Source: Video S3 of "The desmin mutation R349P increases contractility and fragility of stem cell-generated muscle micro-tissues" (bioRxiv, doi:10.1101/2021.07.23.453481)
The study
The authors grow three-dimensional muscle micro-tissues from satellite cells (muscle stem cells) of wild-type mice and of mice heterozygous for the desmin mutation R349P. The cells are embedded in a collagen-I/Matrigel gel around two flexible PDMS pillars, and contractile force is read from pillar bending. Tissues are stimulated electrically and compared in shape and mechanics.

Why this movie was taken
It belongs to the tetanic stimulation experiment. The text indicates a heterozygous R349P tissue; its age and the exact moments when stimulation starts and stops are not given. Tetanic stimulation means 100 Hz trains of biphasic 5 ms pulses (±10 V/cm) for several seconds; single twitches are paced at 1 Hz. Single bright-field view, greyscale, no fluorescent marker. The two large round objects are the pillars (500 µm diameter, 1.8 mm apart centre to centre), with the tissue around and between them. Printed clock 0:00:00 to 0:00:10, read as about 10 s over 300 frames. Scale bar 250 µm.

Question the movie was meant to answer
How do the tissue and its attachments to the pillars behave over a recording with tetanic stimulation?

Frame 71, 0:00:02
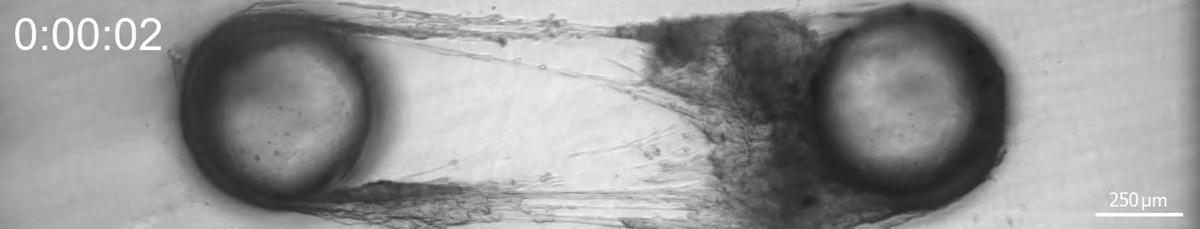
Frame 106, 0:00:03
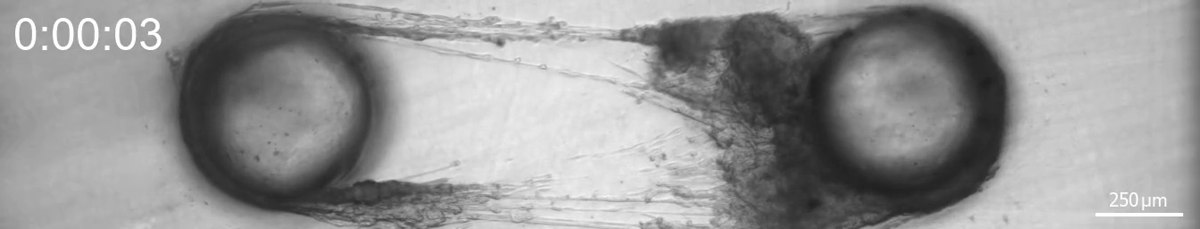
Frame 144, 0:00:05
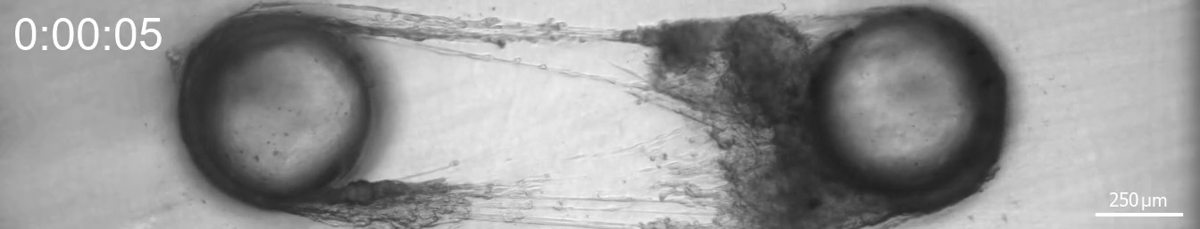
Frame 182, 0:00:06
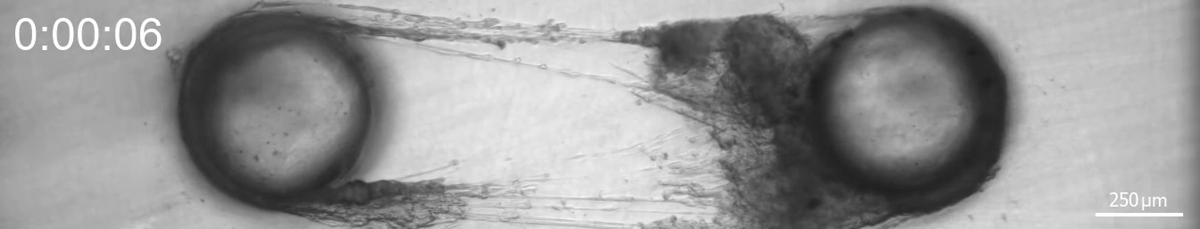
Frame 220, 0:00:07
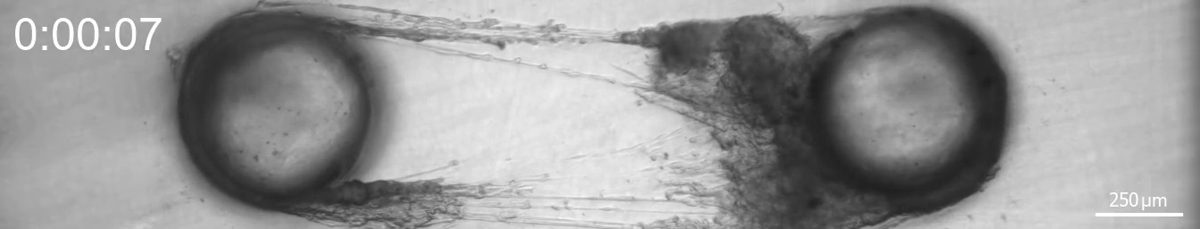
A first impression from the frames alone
The dense mass stays shortened while the pillars unload, so bend and tissue shortening come apart. Seen: the final bend is only about twitch-sized, yet specks next to the frayed edge remain far more displaced than at a twitch peak (by eye in the close-ups, roughly twice as far) and creep slightly further toward the dense mass. The edge does not slide back. Inference: fatigue or calcium decline should let the bent pillars re-extend the mass as they straighten. Staying short, or shortening further, under a falling load is what still-active myotubes should do when the series link gets longer. This internal test favours structural loss over fatigue, and implies that pillar bend under-reports contractile activity in a damaged tissue.

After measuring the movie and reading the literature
Torn muscle tissue keeps shortening as force falls
In one desmin-mutant muscle micro-tissue filmed tearing during strong stimulation, the pull on its pillars fell by nearly half while the tissue clump between them kept shortening, which points to broken connections more than tiring muscle, although whether the clump was still actively contracting was not tested.

What could not be tested comes first: there is no calcium signal and Video S3 shows no end of stimulation, so whether the clump was still actively contracting is open.

A muscle micro-tissue pulls on two flexible pillars, and force is read from their bending. The first reader saw the pillars straighten during tetanus in this desmin-mutant tissue while the dense clump stayed short, and argued for broken links over tired muscle.

The observation holds in this one tissue. Summed bend peaks at 54 µm and falls to 28.5 µm, a twitch's worth. The frayed edge meanwhile reaches 75 µm, 2.6-2.9 twitches, and is still creeping. Eight of eight non-overlapping distances inside the clump shorten after frame 86, each beyond its tracking error. Against a simple reading, the upper clump moves away from the right pillar as it unloads: the clump shortens, its link does not. Nor is damage shown to precede the force peak. At the peak, edge shortening per unit bend is below a twitch's and exceeds it only from frame 85; the lower strand departs at the peak itself, about frame 75.

Structural loss is well supported. The lower strand opens by about 273 µm with both ends retracting, and fibres visibly separate and recoil in frames 78-110.

Controls agree, with limits. In wild-type Video S1, bend sags 7% and 8 of 9 gauges re-lengthen, but the load drop is small. In mutant Video S2, bend sags 20% and 7 of 8 axial gauges shorten slightly more, though only 4 of 8 slopes are clearly negative.

S2 also shows why staying short does not prove activity. When stimulation stops on camera, all 8 axial gauges drop quickly, so part of the held shortening was active; yet 25-110% of a twitch remains at rest. A torn fragment has little to pull it out again. Recoil, creep and contracture therefore remain open in S3.

The paper reports the rupture, names this movie as its example, notes that unloaded fibres deform strongly, and says the clump cannot contribute to bending. All five figures were opened; none plots shortening against bend. The nearest other papers opened cover R349P fragility under stretch, imposed slack in activated bundles and strain with pillar force in cardiac tissue.

Verdict: real, and mechanically expected once links tear. What is new is a measurement, in one tearing tissue, that refines a reported rupture.

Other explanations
1. Fatigue or calcium decline in an intact tissue. For: force sags 7% in wild type too; upper mass-to-pillar distances lengthen in S3. Against: predicts re-lengthening inside the clump, contradicted by 8 of 8 gauges, and tearing is visible. Sole cause about 5%; contributor about 40%.
2. Passive recoil, viscoelastic creep or compaction after tearing, activity irrelevant. For: S2 retains 25-110% of a twitch after stimulation ends; S3 creep decelerates; a torn end has little to re-extend it. Against: S2's drop at stimulation end shows that some held shortening there was active; not tested in S3. Sole cause of the persistence about 30%.
3. Contracture after overload. For: Fig. 5A and S2 show raised resting force after tetanus. Not separable in S3. Contributor about 15%.
4. Rotation or shift of the clump misread as shortening. For: 23-48 µm downward motion, single focal plane. Against: 2-D internal distances shorten in 8 of 8. Out-of-plane motion is not excluded. Main cause about 10%.
5. Drift, focus or codec artefact. Against: background 0.4 px or less, isolated jump only. Below 2%.

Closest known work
Nearest: the source preprint 10.1101/2021.07.23.453481 (opened): same movie, same tearing, unloaded fibres deforming strongly, clump not contributing to bend. Left as new: only the measurement that clump shortening and bend run in opposite directions during one tetanus, with the wild-type contrast.
PMC5431221 (opened, passages): R349P fibre bundles rupture more readily under stretch. Same fragility; stretch is external and passive.
PMC6656739 (opened, passages): R349P bundles in slack and stretch tests; activated bundles shorten when unloaded. Same principle; the slack is imposed, not from tearing.
PMC13492994 (opened, passages): tissue strain and pillar force tracked together in cardiac microbundles; main contraction mode correlates positively with force. Same kind of measurement; no tearing described in the passages read.
PMC9126583 (opened, passages): review of force readouts and detachment risk; this dissociation not in the passages read.
PMC10965069, PMC11304080, PMC7906603: abstracts only. PMC3870703 (necking and failure, from memory) is not in the open collection, so it is an unchecked lead.

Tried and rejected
Claim that the edge leaves the twitch line before the force peak (made in my first draft): rejected by a check. Shortening to the right pillar as the main measure: rejected, it mixes the clump with its link and gives the opposite sign in the upper mass. Gauges with shared end points: kept as first look, replaced by non-overlapping, error-tested gauges. Tracks dropped: 'fibre tip' (score 0.30), first mass-top track (jumped), S2 Ltop (drifted at rest), three S3 points failing forward-backward checks. Two of 10 S2 gauges run across the tissue and lengthen in contraction; left out of the axial count. Forward-backward errors were not measured in S1 or S2. Stimulation-off step in S3: none found, the only step being at frame 251, while S1 and S2 show clear ones. Searches found no direct match; that does not prove absence.

